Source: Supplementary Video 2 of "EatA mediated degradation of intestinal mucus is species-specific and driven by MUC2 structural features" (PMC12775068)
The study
The authors ask how EatA, a protease secreted by enterotoxigenic E. coli, acts on the intestinal mucus layer and its main protein, the mucin MUC2. They use purified proteins, and pieces of living colon from mice and people kept in a perfusion chamber.

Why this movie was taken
It is the untreated control for colon from wild-type C57BL/6N mice. The figure legend says no protease was added; the methods also mention an inactive EatA variant as a control, so the exact control solution is not certain. Distal colon was opened, stripped of muscle and mounted flat at 37 °C. Cyan is tissue, stained with the DNA dye Syto9; red is 1 µm fluorescent beads, about the size of bacteria, added to the luminal side to mark the top of the mucus. The mucus itself is not stained. Single panel: a confocal z-stack seen from the side, tissue at the bottom. Printed clock 0:00 to 19:47 (min:s), 18 frames. Scale bar 50 µm.

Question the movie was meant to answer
Without active protease, where do the beads lie relative to the tissue surface, and does this change over time?

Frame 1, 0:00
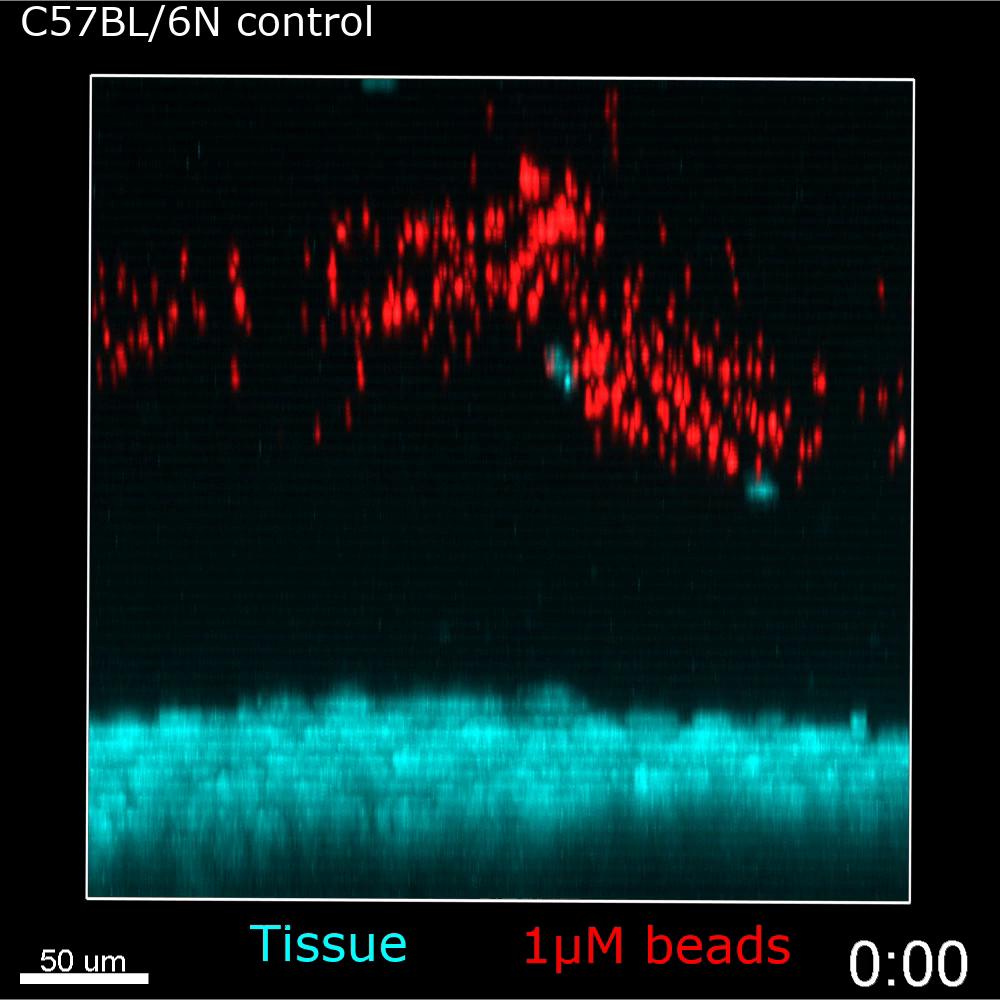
The distal colon keeps its dense bacterial community off the epithelium with a mucus gel. Goblet cells secrete MUC2, which expands into a net-like polymer; in mouse distal colon, other work shows an inner layer that stays attached to the epithelium and normally excludes particles the size of bacteria, with renewal from below balancing loss at the luminal side. EatA could open this barrier by cutting MUC2, so this untreated explant asks how well the gel holds when no active protease is present.

At the start the barrier appears intact. The Syto9-stained mucosa forms a continuous, gently uneven surface, and essentially no beads lie on it or just above it. The unstained mucus is inferred from that gap: the lowest beads sit roughly 90 to 150 µm above the epithelium, held up although gravity should draw them down. The beads form a thick, sloping band rather than a flat sheet, higher over the middle of the tissue, so the gel surface is probably uneven, with some beads lodged in looser upper mucus. Projection through the stack's depth also thickens this band. A few Syto9-positive bodies at the band's lower edge are probably shed cells or debris caught in the mucus.

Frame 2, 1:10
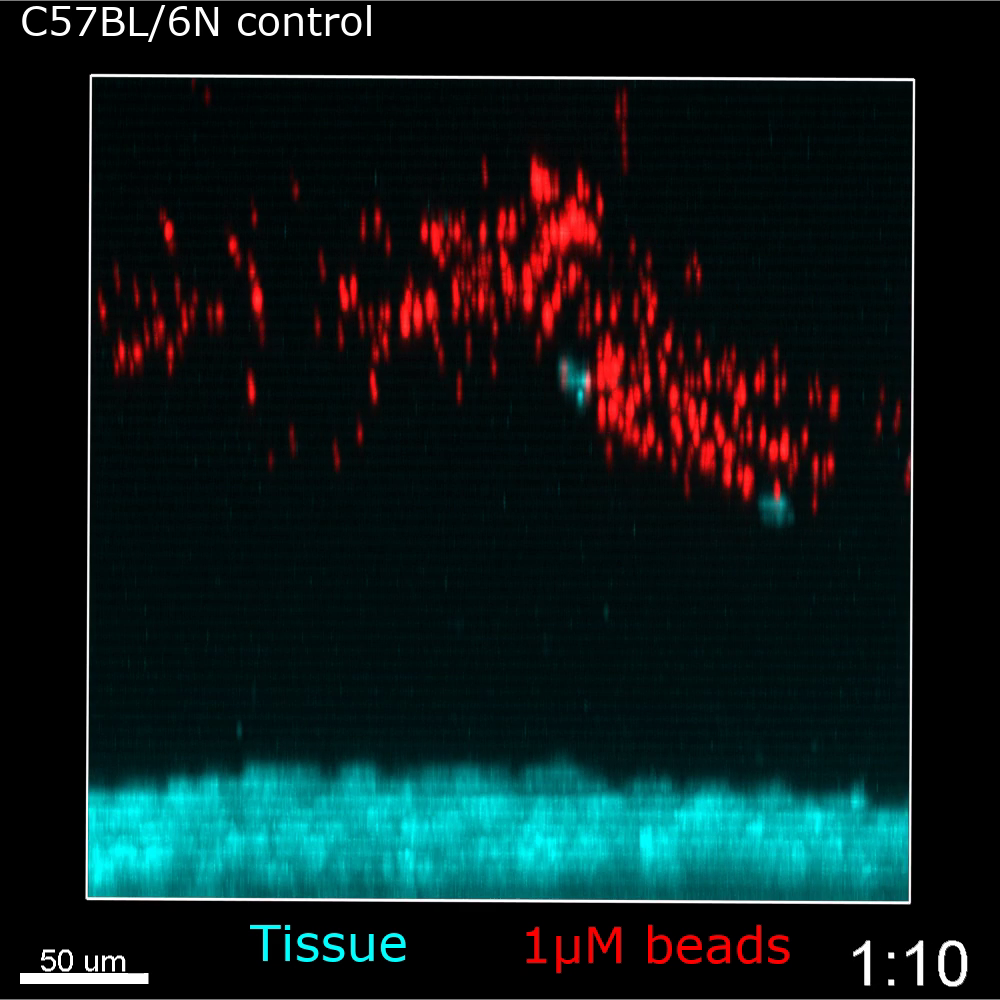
The mucus barrier holds, and the bead-free layer beneath the beads thickens by roughly 20 µm in 70 seconds. Most of this comes from the mucosa sinking by nearly 30 µm as an intact sheet, keeping its surface bumps. The shed bodies and lowest beads follow by only about 5 to 10 µm, and the highest central clusters by about 2 µm. The beads also slide about 5 to 8 µm sideways, roughly 3 µm more than the typical tissue shift, so the upper mucus shears slightly over the epithelium. Because sinking falls off with height and the clusters keep their arrangement, the beads are probably held in a connected gel that stretches or swells between them and the epithelium, rather than settling through fluid.

Goblet cell secretion and MUC2 expansion could contribute, but mucus in mouse colon explants grows only about 2 µm per minute [PMC11045866], so this is too fast for steady secretion alone. The explant probably relaxed on its mount and pulled the attached mucus with it; stage drift could add to the sinking but would not by itself widen the gap.

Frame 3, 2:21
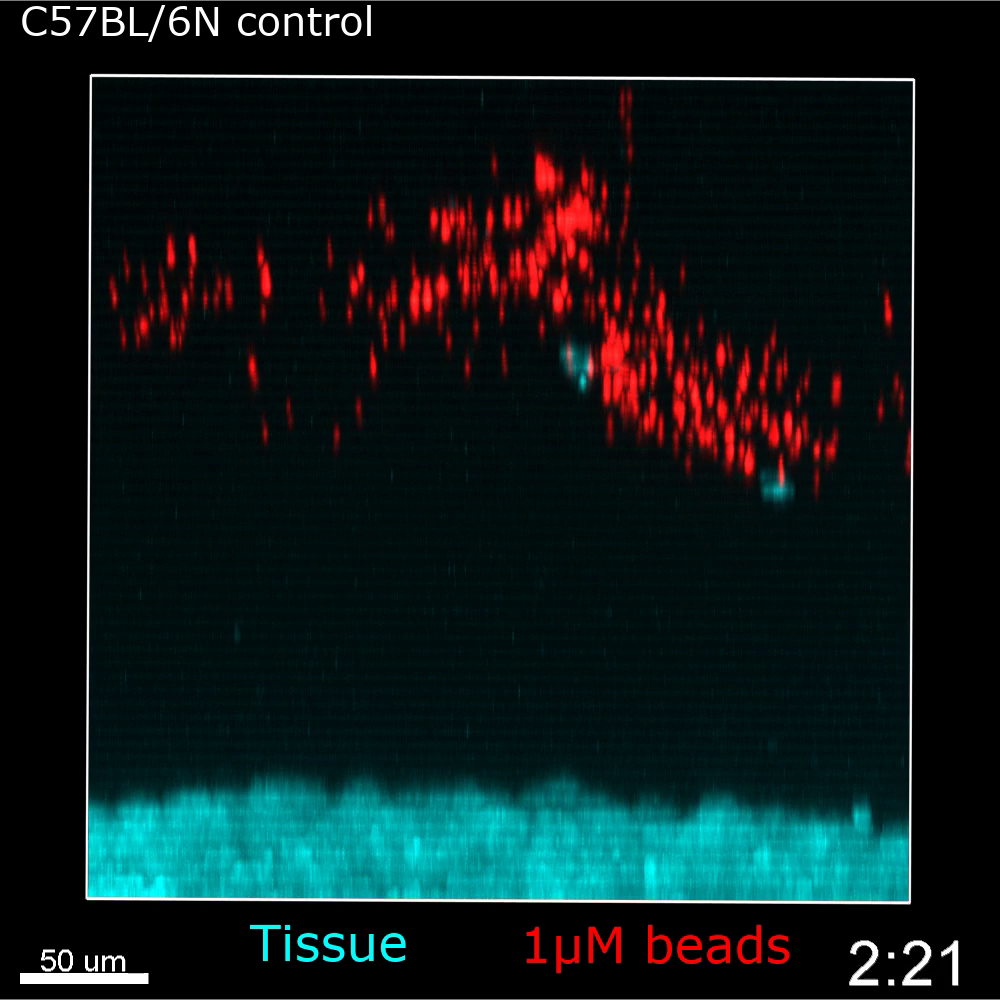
The mucus barrier stays intact and its bead-free layer keeps thickening, by another 14 to 15 µm in about 70 seconds, but now from both sides. The mucosa sinks more slowly, by roughly 6 to 8 µm, while the lowest beads and the shed bodies beside them rise by about 6 to 8 µm. The highest central clusters rise about 4 to 5 µm, so the bead band flattens slightly while keeping its arrangement. Stage drift alone cannot move tissue and beads in opposite directions.

The earlier idea that the sinking tissue simply pulls the mucus down no longer suffices. The shed bodies regain nearly all the height they lost, as an elastic gel recoiling from a stretch might, yet the widening gap needs extra volume beneath them. Swelling of the MUC2 network, with some fresh secretion, is plausible. Because the mucus is unstained, partial lifting of the gel off the epithelium, with fluid filling in, remains possible.

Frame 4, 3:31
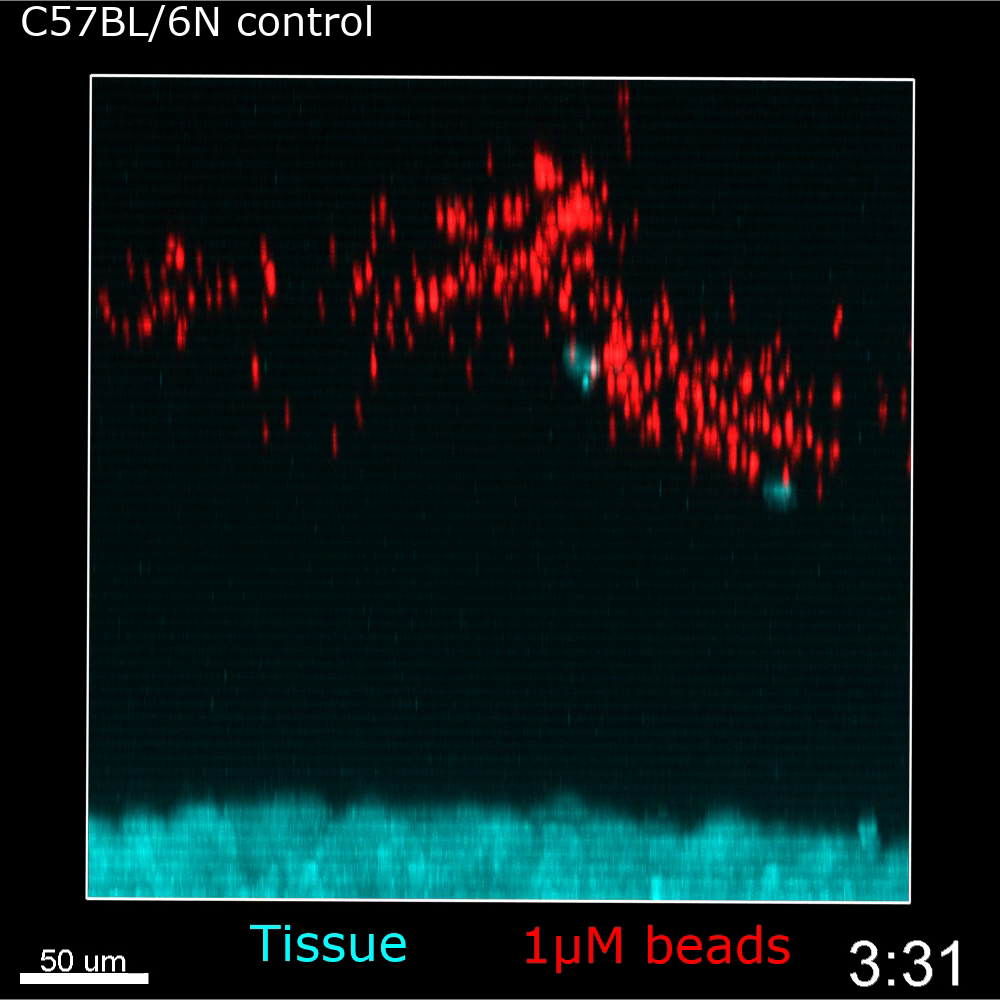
The mucus barrier still holds, and the bead-free layer keeps thickening, but at about half the earlier pace, gaining roughly 6 to 7 µm in 70 seconds. Nearly all of this gain comes from the mucosa sinking about 6 µm as an intact sheet. The shed bodies, the lowest beads and the highest clusters all hold level to within about 1 µm, too little to resolve with optical sections about 5 µm apart. The gel's earlier upward recoil has therefore paused, while the tissue beneath it keeps moving.

Tissue and most beads also shift sideways together by about 1 to 2 µm, so some sample drift is likely. If drift accounts for part of the sinking, gel expansion may be what keeps the beads level; at 5 to 6 µm per minute, however, the widening is still two to three times the roughly 2 µm per minute of mucus growth reported in mouse explants [PMC11045866]. Lifting of the gel remains possible. A few beads at the luminal side change position independently, probably in fluid or looser mucus, yet none enters the clear layer.

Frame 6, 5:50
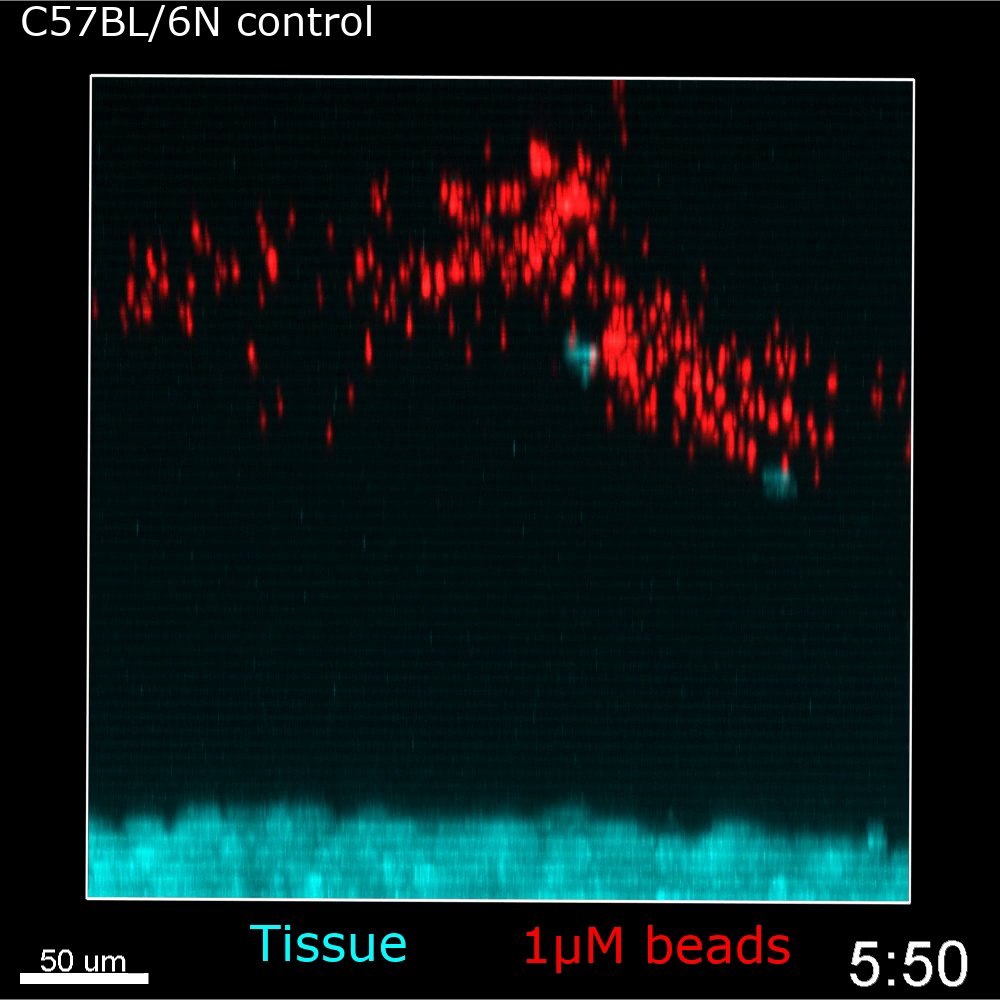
The mucus barrier still holds, and its bead-free layer gains only about 7 to 8 µm in this 139-second interval, with most of the gain coming in the first half. The mucosa sinks about 3 µm while the central beads and shed bodies rise about 4 to 6 µm, so the gel again gains room from both sides. Both movements almost stop in the second half, leaving the widening there near 1 µm per minute. A fast phase that dies away fits a gel relaxing or swelling toward equilibrium after mounting better than steady goblet cell secretion alone, although slow secretion could be hidden within it.

The central bead clusters and shed bodies keep their arrangement, and most flank beads rise with them by about 5 to 6 µm with little sideways movement, so all probably sit in one connected MUC2 network. A bright bead at the top of the flank behaves differently, moving roughly 6 µm toward the middle and 10 µm up, so it probably rides in looser mucus or fluid above the firmer gel. Even the mobile beads stay above the clear layer.

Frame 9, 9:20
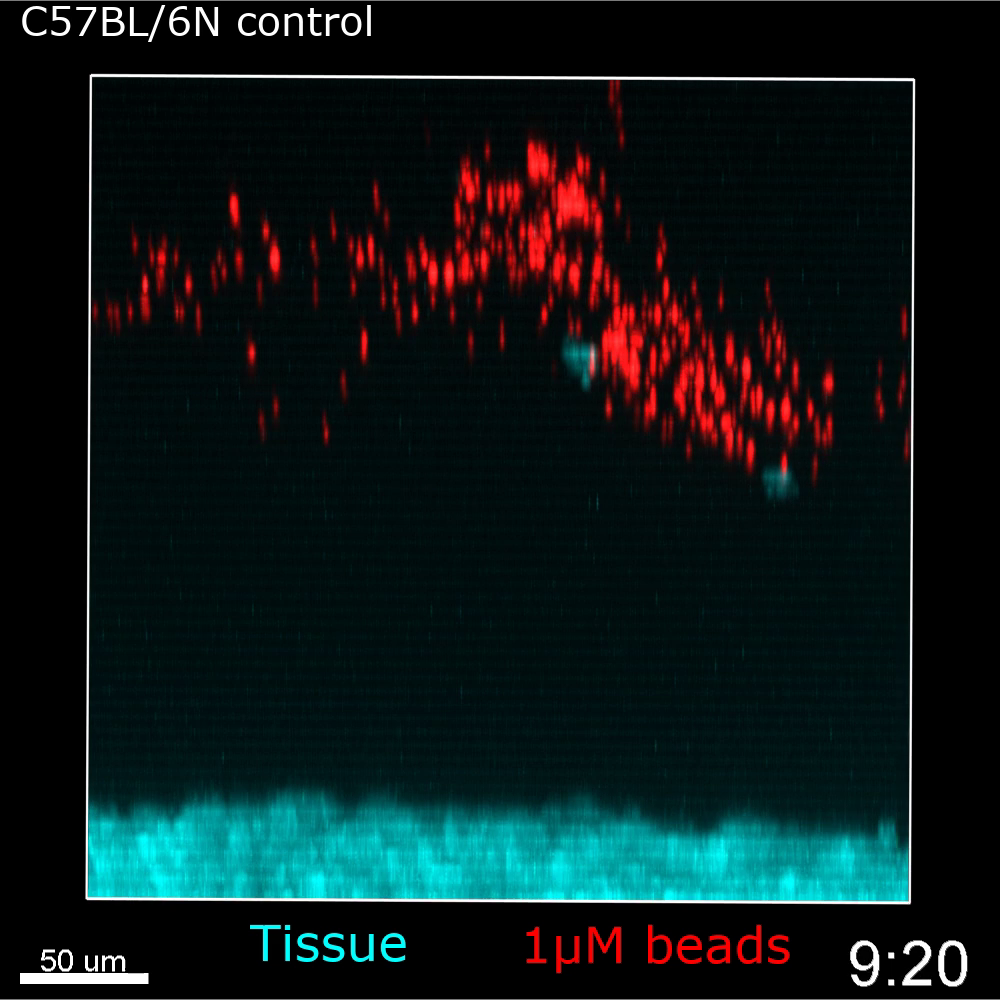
The mucus barrier holds, but its bead-free layer has stopped thickening and narrows slightly, by about 2 to 4 µm over 210 seconds. The mucosa drives this by rising gradually and creeping sideways by up to about 4 µm, while the central bead clusters and shed bodies stay within about 1 µm of their height. Simple stage drift would carry the beads too, so the tissue is probably recoiling or swelling on its mount and gently compressing the gel. Steady goblet cell secretion, if present, adds no visible thickness here.

Most of the flank mucus is now nearly still: its upper beads rise only about 1 to 3 µm with little sideways movement, and the lowest beads hold their height while drifting about 2 µm outward. One bright bead at the top of the flank keeps travelling on its own, by roughly 15 µm toward the middle and 10 µm up, so it probably lies in fluid or very loose mucus above the firmer gel. No beads enter the clear layer, which remains well over 100 µm deep.

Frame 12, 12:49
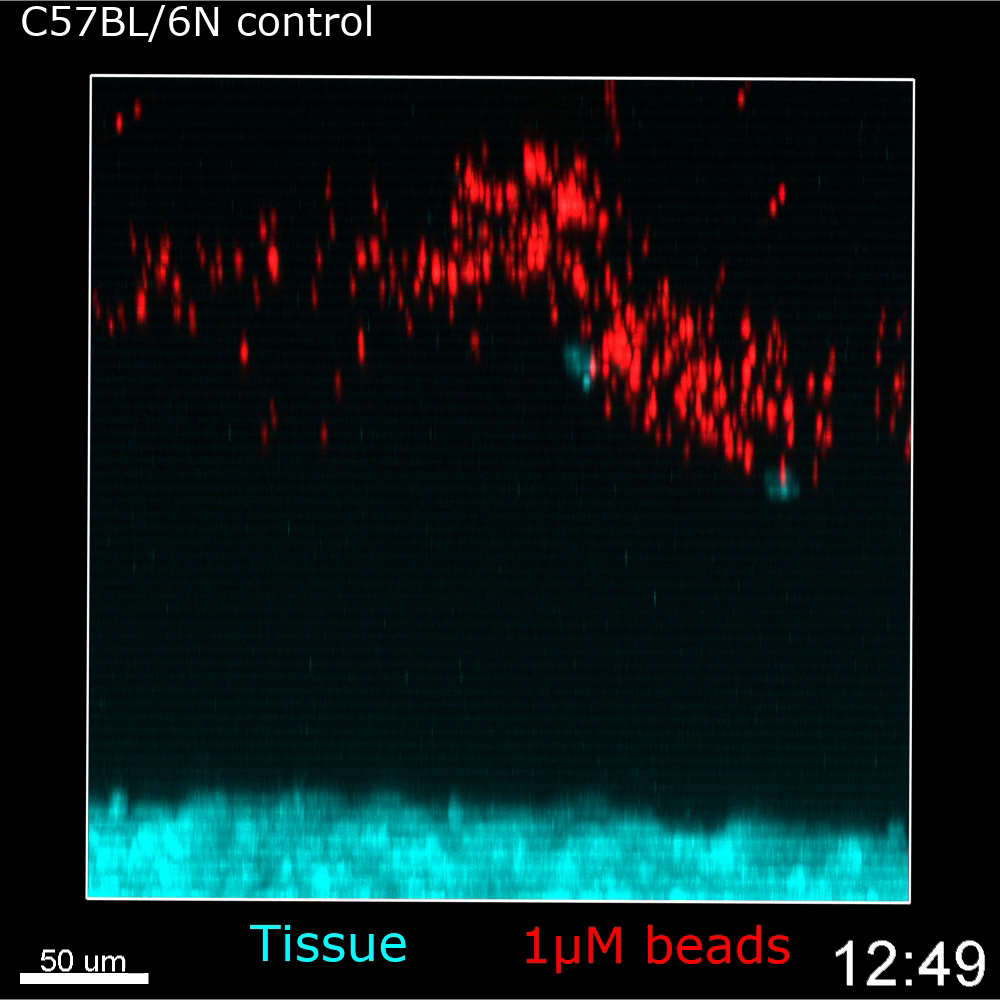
The mucus barrier has settled into a near-steady state. Over 210 seconds the central bead clusters and mucosa change height by only about 1 to 2 µm, and the shed bodies settle by about 2 to 3 µm, leaving roughly 120 to 125 µm of clear space beneath the lowest of them. The mucosa stays level until a rise of about 1 µm, up to 2 µm toward one edge, in the last 70 seconds. Any secretion under way adds no measurable thickness, and no MUC2 loss large enough to let beads through is evident.

The flank mucus is also nearly still, its lower beads moving only about 1 to 2 µm. The bright upper flank bead has left its former place, while isolated beads appear well above the band on both sides and change position between time points, so they are probably drifting in fluid or very loose mucus. The tissue's Syto9 signal brightens by about 10%, probably from continued dye uptake. In the last 70 seconds a slender Syto9-bright cell appears at the epithelial surface and stands about 5 µm above its neighbours; it may be starting to shed, although loss of membrane integrity that lets in dye is also possible. The surrounding epithelial sheet stays continuous.

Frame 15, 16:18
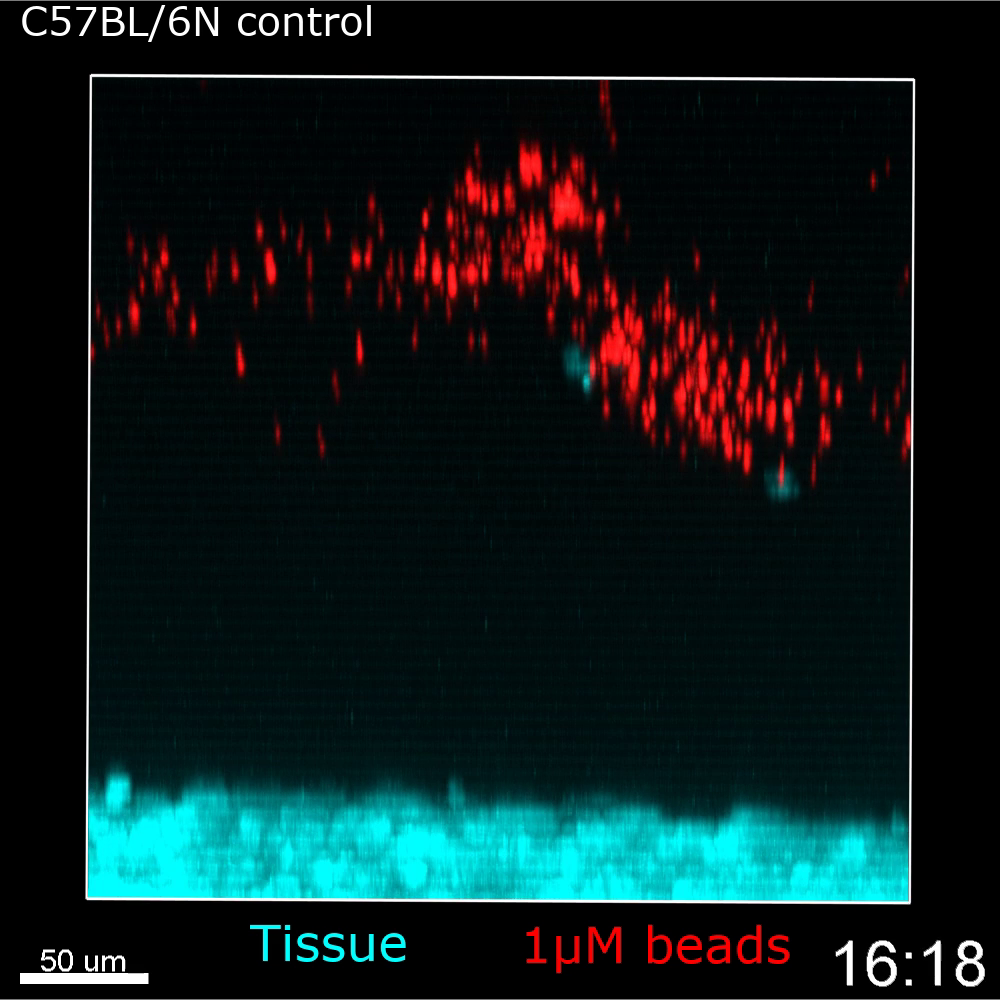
The mucus barrier still excludes the beads, but its clear layer narrows slightly as the mucosa resumes rising. The epithelial surface moves up by about 3 µm over 210 seconds, fastest in the first third and not at all in the last, while the shed bodies and lowest central beads barely move. The tissue probably swells or shifts on its mount in steps, compressing the gel from below. Just under 120 µm remains clear beneath the lowest shed body.

The flank mucus sags slightly outward, its beads dropping roughly 1 to 5 µm, mostly in the last third and with their arrangement largely kept, so the gel there is probably settling or relaxing. One of its lowest beads fades from view, probably leaving the imaged depth. Isolated luminal beads come and go, consistent with fluid or very loose mucus.

The Syto9-bright cell at the epithelial surface becomes brighter, broader and rounder, and its top rises faster than its neighbours, standing about 8 µm above them. A second, fainter one sharpens nearby along the surface. Rounding and protruding fit early shedding of dying cells, but neither has detached, and brighter dye alone would enlarge their apparent outlines.

